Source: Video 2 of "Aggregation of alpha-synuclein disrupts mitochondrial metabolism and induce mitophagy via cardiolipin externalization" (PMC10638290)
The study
The authors use a light-induced protein aggregation (LIPA) tool, in which a plant photoreceptor (CRYolig2) that clusters under blue light is fused to mCherry, with or without alpha-synuclein, a protein linked to Parkinson's disease. They test how alpha-synuclein overexpression and aggregation each affect mitochondria.

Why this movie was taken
It belongs to a live-imaging series comparing the control construct with the alpha-synuclein construct after different times of blue light. Here, HEK cells stably express the control, LIPA-Empty (CRYolig2-mCherry without alpha-synuclein), and had been light-stimulated for 3 h. Green is mitoGFP, a GFP targeted to mitochondria; red is taken to be the mCherry of LIPA-Empty (the colours are not stated in the legend). Single panel, confocal, 2 µm stack. The printed clock runs from 0.0 to 237.5 s over 96 frames, about 2.5 s apart; the legend says 5 min and the methods about 2 s per stack. Scale bar 10 µm.

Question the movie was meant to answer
How is the red LIPA-Empty signal distributed relative to mitochondria over time, and do the two come into contact, how often and for how long?

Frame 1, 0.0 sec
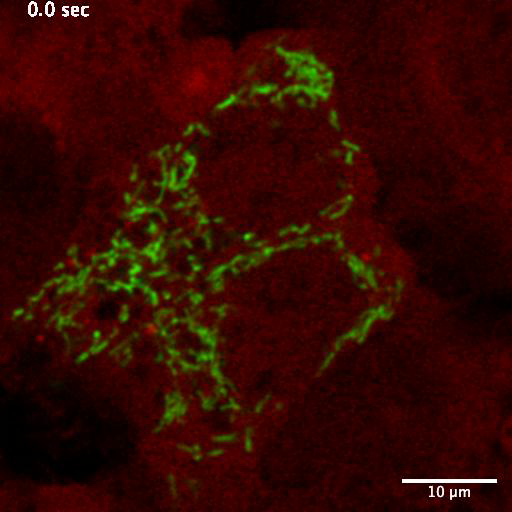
HEK cells stably making LIPA-Empty carry a light-switchable protein throughout their volume: CRYolig2 oligomerises when its flavin absorbs blue light and, in other work, comes apart over minutes in the dark, while mCherry reports where it is. With no alpha-synuclein attached, this cell shows what the photoreceptor and illumination do by themselves. Its mitochondria, marked by mitoGFP, normally travel on microtubules, fuse and divide, so a red cluster could meet one by chance or stay tethered to it. Following both for about four minutes should separate passing encounters from lasting contact.

After 3 h of light, LIPA-Empty is still mostly dispersed, filling the cytoplasm and, more faintly, the nuclei as an even haze. Only a few small puncta stand out, some beside mitochondria and at least one apart from them. These may be CRYolig2 clusters, or mCherry accumulated in lysosomes, where it resists degradation; one frame cannot tell. The mitochondria form short rods, curved tubules and a branched mesh, squeezed into the cytoplasm around two large mitochondria-free areas that are probably nuclei, of one binucleate cell or two abutting cells. They are neither uniformly fragmented nor swollen. Neighbouring cells contain LIPA-Empty without visible mitoGFP, consistent with mitoGFP having reached only some cells.

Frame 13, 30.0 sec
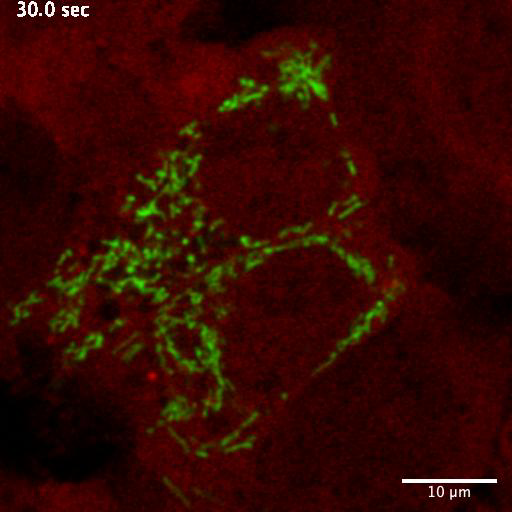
The cell is moving its contents around, and one bright mCherry punctum shows that touching a mitochondrion need not mean being tethered to it. It starts beside the mitochondrial mesh next to the lower nucleus, travels about 4.5 µm into mitochondria-poor cytoplasm within roughly 15 s, then almost stops. That run averages about 0.3 µm/s in one main direction, which fits motor-driven transport better than free diffusion. Motion does not identify the cargo: an endosome or lysosome holding mCherry, or a CRYolig2 cluster hitching along microtubules or on another organelle, would look alike.

A fainter punctum near the right edge of the cell seems to reach a mitochondrion by about 25 s. On the crowded opposite side two puncta persist through the interval; one overlaps a mitochondrion at 20-27.5 s and is slightly apart again at 30 s. Overlap in either place may be only optical. Most LIPA-Empty remains diffuse.

The mitochondria bend and regroup. By 20 s an arm has parted from the apical tuft, through fission or by sliding away from a mere neighbour. Tubules persist, without general fragmentation.

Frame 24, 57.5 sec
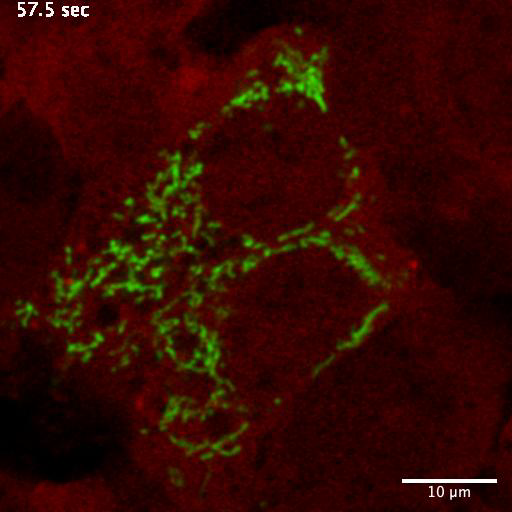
LIPA-Empty puncta are still meeting mitochondria, some leaving and one now lodged against them. At the right edge of the cell, where one seemed to reach a mitochondrion earlier, the mitochondrial tip draws back. A punctum is distinct just beyond it at 40-45 s, is hard to see, and by 57.5 s lies near the cell margin with no mitochondrion beside it. If it is the same particle, any contact lasted only some 20 s. The punctum that had parked in mitochondria-poor cytoplasm leaves at 32.5 s and is seen on the way to a new stop about 3 µm off, reached by 40 s, where it barely moves: another short run and pause, still clear of mitochondria.

On the crowded opposite side, one punctum comes to rest in a fork between mitochondria and overlaps their edge from about 50 s to 57.5 s, a candidate for longer contact. Nearly half the cytoplasm there lies within 0.3 µm of a mitochondrion, so chance closeness is likely too.

The mitochondria keep remodelling: two tubules beside the lower nucleus appear to meet off and on around 40-52 s, then show a gap. That could be brief touching, fusion and fission, or just sliding; the network remains tubular.

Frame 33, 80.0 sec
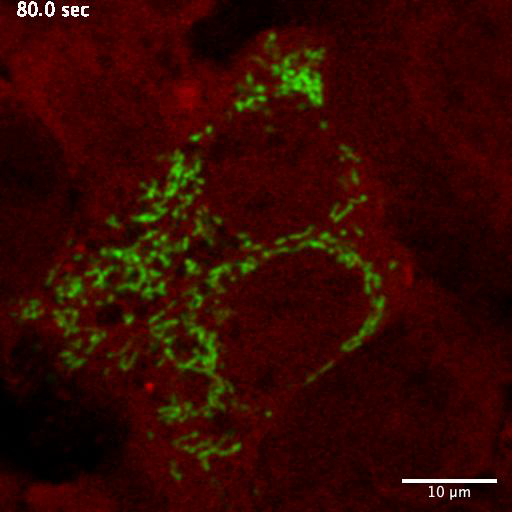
The cell keeps one LIPA-Empty punctum lodged against mitochondria for about 25 s, while its most mobile ones stay clear. In the crowded mesh, the punctum in the mitochondrial fork shifts by only about half a micrometre and overlaps or abuts their edge from 50 to 75 s; by 80 s it is nearly 1 µm away. That is longer than a passing touch, yet it ends, and wedging between crowded mitochondria would explain it as well as a tether.

In the mitochondria-poor cytoplasm, the lower-left punctum moves about 2 µm, then holds nearly still from 70 to 80 s with no mitochondrion within 2 µm. It needs no mitochondrial anchor to pause. At the right margin, LIPA-Empty signal stretches along the cell edge by 80 s, perhaps a vesicle moving during the stack or an elongated carrier. Most LIPA-Empty remains diffuse.

Mitochondria around the lower nucleus come back together: the upper arm swings toward the tubule on the outer flank, and from about 70 s only a narrow gap with a faint bridge remains, giving a nearly continuous arc at 80 s. Without evidence that their contents mix, fusion cannot be told from close apposition.

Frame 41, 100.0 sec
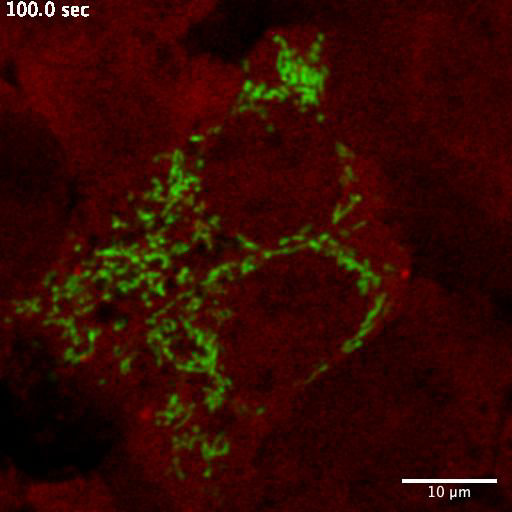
LIPA-Empty now gives its clearest touch-and-go with a mitochondrion. At the right margin the stretched signal condenses into a punctum by 85 s. It moves inward about 1.5 µm, lies over or beside a small, separate mitochondrion around 90-97 s, and is back at the cell edge, clear of it, at 100 s. If it is one particle, contact lasted 10 s or less, with no sign that the mitochondrion was pulled along. Reversing direction fits a vesicle on opposing motors or a loosely confined particle, not a cluster anchored to the mitochondrion.

The lower-left punctum leaves its pause, approaches a mitochondrial cluster to within about 1 µm at 85-87.5 s, swings away and drifts back, without clear contact. Beside the round void at the left, a punctum appears from 95 s and overlaps the end of a tubule at 97.5-100 s. In a neighbouring cell, a broad LIPA-Empty patch that had been bright is dim by 87.5 s and partly back by 100 s; recovery fits movement in and out of the slab better than dispersal.

The mitochondria trade partners too: the side arm that parted from the apical tuft now reaches it again, while the arc flanking the lower nucleus shows a gap at 100 s. Such easy reopening favours apposition over lasting fusion there.

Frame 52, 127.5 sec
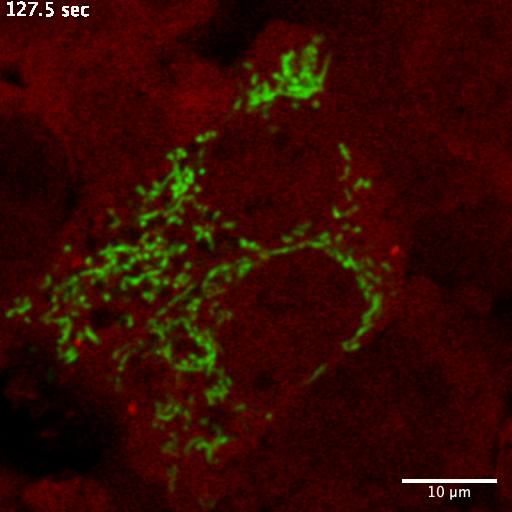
The cell keeps two LIPA-Empty puncta off mitochondria while a third stays among them. The right-margin punctum sits nearly still until 112.5 s, dimming briefly at 110 s, and is lost at 115 s. Signal passes slightly inward at 117.5-120 s and settles about 2 µm along the same edge by 122.5 s, so it is probably the same vesicle after a short run. The lower-left punctum jitters within about 1.5-2 µm, staying short of the neighbouring mitochondria, as if confined or weakly tethered to something unlabelled.

The third punctum, near the round void at the left, can be followed through the whole interval. It overlaps a mitochondrial tip until about 107.5 s, then sits between two short mitochondria, usually within 0.5 µm of one. That is the longest association so far, although it changes neighbours and crowding alone could hold it there.

The arc flanking the lower nucleus stays open until about 120 s, touches again by 122.5 s and looks continuous at 127.5 s, another reversal that still leaves apposition and fusion unresolved. Beside the upper nucleus, a rod gives way to shorter pieces, by fission, bending or tilting out of the slab, while tubules persist elsewhere.

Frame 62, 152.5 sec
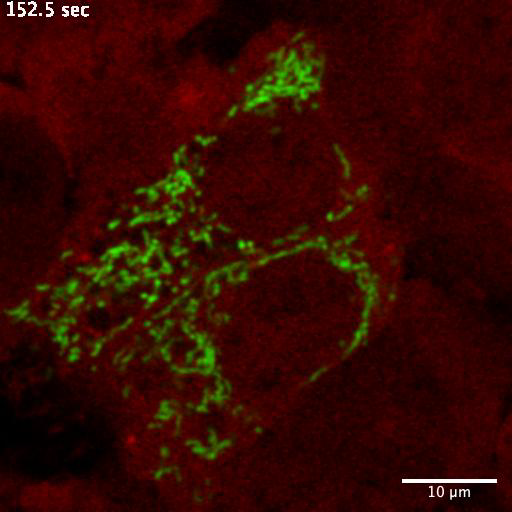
The cell's LIPA-Empty puncta mostly jitter in place, then move in short bursts. The lower-left punctum stays within about 1 µm until 147.5 s, then covers roughly 2.5 µm along the cell margin in 5 s, still clear of mitochondria. About 0.5 µm/s after such confinement supports motor-driven transport, of a vesicle or of a cluster riding on another organelle. The right-margin punctum dims and wanders about 1.5 µm inward and back without reaching a mitochondrion.

The punctum near the round void keeps its place among short mitochondria, moving with its surroundings by about 1.5 µm to the void's rim and overlapping a mitochondrial tip at 140-147.5 s. It is still there at 150 s, now a few tenths of a micrometre off, and dim at 152.5 s. It has stayed within about 0.6 µm of some mitochondrion for nearly a minute; shared confinement explains this as well as tethering does. Another lingers intermittently at the left margin beside the mitochondrial mass.

The pieces beside the upper nucleus again form a smooth rod, so the earlier break was more likely tilting or bending than lasting fission, though refusion is possible. The lower nuclear arc stays continuous and its free end extends toward a separate rod.

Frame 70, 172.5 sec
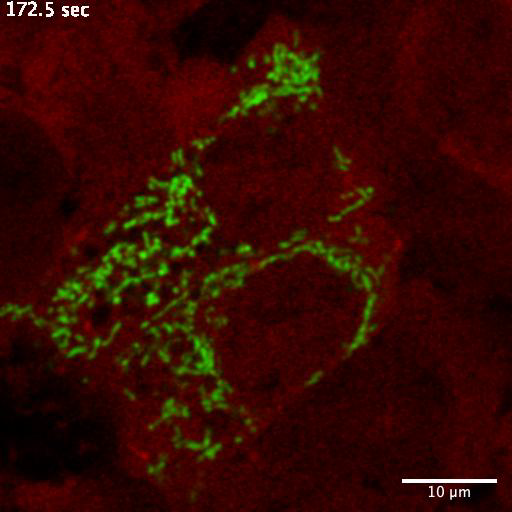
The cell gives another brief LIPA-Empty encounter with a mitochondrion, and ends a longer one. The lower-left punctum continues the run noted earlier, covering about 3 µm along the margin by 160 s. It then parks beside a short mitochondrion, slightly apart from it, until about 170 s; by 172.5 s LIPA-Empty signal stretches back the way it came while the mitochondrion stays behind. A reversal after 10 s or so fits a vesicle on opposing motors, though membrane contact is unresolved.

The punctum at the void's rim leaves the short mitochondrion it had touched and slips to the void's flank by 162.5 s, ending about 1 µm from any mitochondrion. It stays with the void, perhaps a vacuole, so no mitochondrial tether holds it now. The right-margin punctum settles at the cell edge, clear of mitochondria, and one at the left moves along the margin. A further one becomes distinct from 167.5 s at the end of a mitochondrial strand bordering the lower nucleus.

Mitochondria near the upper nucleus line up into a beaded arc, and two short pieces on its opposite side form one rod, by apposition or fusion. The nearby longer rod becomes short and forked, so its shape is still changing or tilting.

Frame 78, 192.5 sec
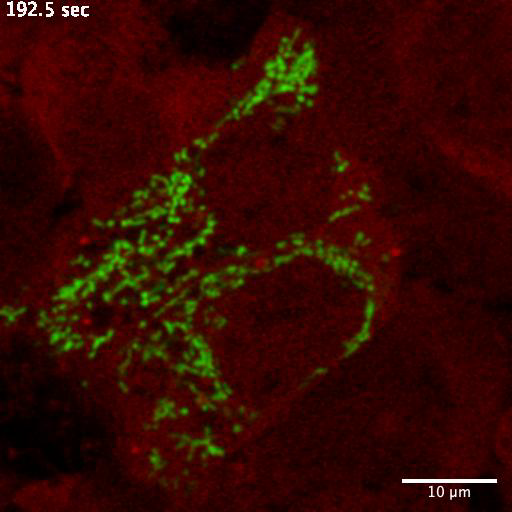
The cell holds several LIPA-Empty puncta in small territories while mitochondria move around them. The one near the lower nucleus shows this best. At 172.5 s it lies against the end of a mitochondrial strand; from about 175 s that end thins and draws back roughly 1 µm, and by 185-192.5 s the punctum sits in the gap, still visible at nearly the same place. It was not dragged along, so it is more likely wedged or held by something unlabelled than tethered to that strand.

The punctum beside the round void stays there too, although the mitochondrial chain below the void breaks away from its left-hand neighbours by about 190 s, so it follows the void more than any one mitochondrion. The left-margin punctum jitters within roughly 1.5 µm, with a small mitochondrion beside it near 185 s but not at 192.5 s. The lower-left punctum shuttles about 2 µm out and back, and the right-margin one barely moves.

The rod on the outer side of the upper nucleus parts from its forked neighbour at 180 s, touches it again at 185-187.5 s and is apart at 192.5 s. Such quick reversals favour apposition over fusion.

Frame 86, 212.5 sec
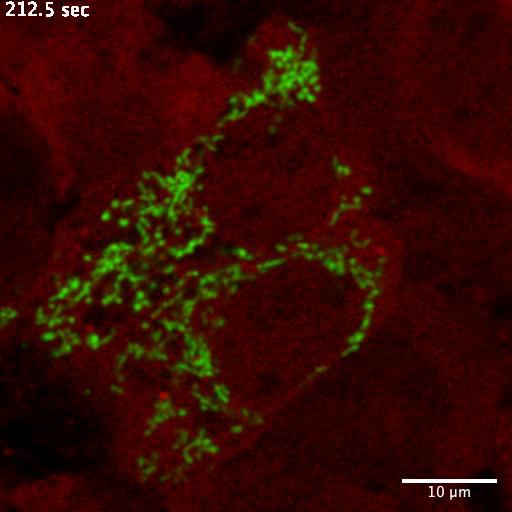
The cell lets several LIPA-Empty puncta shift closer to mitochondria, but still gives no clear sign of capture. The punctum beside the void slips toward the mitochondrial chain below and overlaps it around 200-202.5 s. It is then lost, and signal returns beside the chain at 212.5 s, so the punctum is not fixed to the void. The right-margin punctum holds still until about 205 s, then moves inward roughly 1.5-2 µm, ending near a small mitochondrion. The lower-left punctum disappears early. One appears about 5 µm away by 205 s at the edge of a mitochondrial cluster, overlaps it at 207.5-210 s and lies just off it at 212.5 s, consistent with another motor-driven run if it is the same vesicle. The punctum by the lower nucleus lies against the returning strand end at 202.5-207.5 s, then shifts about 1.5 µm toward the mesh and dims without vanishing; it stays in that gap rather than with the strand.

Mitochondria at the left edge of the upper mesh change from a rod to separate rounded pieces by about 205 s, and the chain below the void shortens around a rounded end. Local fission or curling could explain both; tubules persist elsewhere.

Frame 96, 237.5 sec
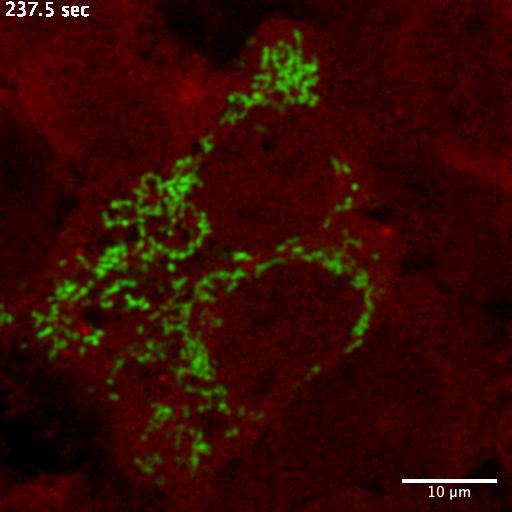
The cell ends the recording with LIPA-Empty still mostly diffuse, and with its few puncta either leaving mitochondria or lingering in the narrow spaces between them. The right-margin punctum stays beside the small mitochondrion until about 220 s, is lost, and a punctum is about 3 µm away at the cell edge by 230 s: an encounter of some 10 s if it is the same one. Beside the lower-left mitochondrial cluster, signal is clear until 215 s and faint at the cluster's edge until about 227.5 s; a punctum seen by 232.5 s lies 1-1.5 µm clear of it.

Two neighbours persist to the end. One punctum stays between the void and the mitochondrial chain, about 0.6 µm off, while the chain changes shape; the other stays in the gap between the mesh and the strand by the lower nucleus. Tethering to something unlabelled or simple confinement would explain both.

The rounded mitochondria at the left edge of the upper mesh line up and form a curved tubule by 230 s, and the chain's rounded end straightens by 217.5 s. Curling or tilting therefore explains the latter better than fission. Over four minutes, this control shows mostly brief encounters, a few longer unresolved associations and continued mitochondrial remodelling without obvious collapse.

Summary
The LIPA-Empty cell carries CRYolig2-mCherry, which can oligomerise in blue light, while mitoGFP marks mitochondria that move, bend and regroup. After 3 h of light, LIPA-Empty remains mostly an even haze through cytoplasm and, slightly dimmer, nuclei from 0 to 237.5 s, with only a few puncta. These pause, jitter and make short runs. One covers 4.5 µm in about 15 s at the start and moves at about 0.5 µm/s around 150 s. Such runs suggest motor transport but do not say whether the cargo is an endolysosome holding mCherry or a CRYolig2 cluster.

Mitochondria keep changing partners. Beside the lower nucleus, two tubules that meet off and on form a nearly continuous arc by 80 s, show a gap from 100 to about 120 s and stay joined after 122.5 s. Beside the upper nucleus, a rod breaks up and reforms between 127.5 and 152.5 s; a second parts from its neighbour at 180 s, touches it at 185-187.5 s and parts again. Tilting, apposition, fusion and fission cannot be separated here. The mitochondria are more clumped and looped at 237.5 s, without obvious collapse.

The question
Partly answered. LIPA-Empty is mainly diffuse, no brighter on mitochondria than beside them. Its puncta repeatedly come near mitochondria. Brief encounters of about 10 s: the right-margin punctum at 90-97 s and again at about 212-220 s, and the lower-left one until 170 s. Longer ones: a punctum in a mitochondrial fork overlaps or abuts it at 50-75 s; the punctum near the round void stays within about 0.6 µm of one mitochondrion or another from 95 to 150 s, overlapping at 97.5-107.5 and 140-147.5 s, then moves off; another sits by a strand end near the lower nucleus from 167.5 s but stays put when the strand retreats. So most encounters are short, but not all. In human neurons, mitochondria-lysosome contacts last about 90 s on average (PMC7985376), so even the longer ones need no alpha-synuclein. A reliable contact rate is not possible: puncta disappear, identities are uncertain, overlap within a 2 µm stack does not prove membrane contact, and nearly half the cytoplasm in the crowded region lies within 0.3 µm of a mitochondrion anyway. One cell cannot represent the control.

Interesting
1. Puncta move in directed runs and reverse without alpha-synuclein. They could be CRYolig2 clusters riding on organelles or mCherry in endolysosomes. The study's unstimulated LIPA-Empty cell shows no comparable puncta, and LIPA-Empty inclusions accumulate with light in other work (PMC8936469), which favours light-induced clusters; but it is one cell, and light could also drive autophagy of the construct. Identity stays open. Test with LAMP1 or LysoTracker co-imaging, nocodazole, and a light-insensitive CRYolig2 mutant.

2. LIPA-Empty stays largely diffuse although exciting mitoGFP, probably with blue light, should itself stimulate CRYolig2, whereas LIPA-alpha-synuclein cells at the same 3 h carry much larger, brighter clumps. Expression may be too low for large clusters, oligomers may be too small to resolve, or alpha-synuclein may promote clustering, as proposed in other work (PMC8936469). The difference is clear; the cause is a guess. Test by comparing cells across expression levels, with number-and-brightness analysis or FRET.

3. Mitochondria on the left change from a branched mesh (0 s) toward clumps, loops and short pieces (237.5 s), while the perinuclear arc opens and closes. This could be ordinary remodelling, focus drift or mild light stress. Low confidence in any cause. Test with thicker stacks, lower exposure, cells lacking CRYolig2, TMRM for membrane potential, and matrix photoactivatable GFP to separate fusion from apposition.

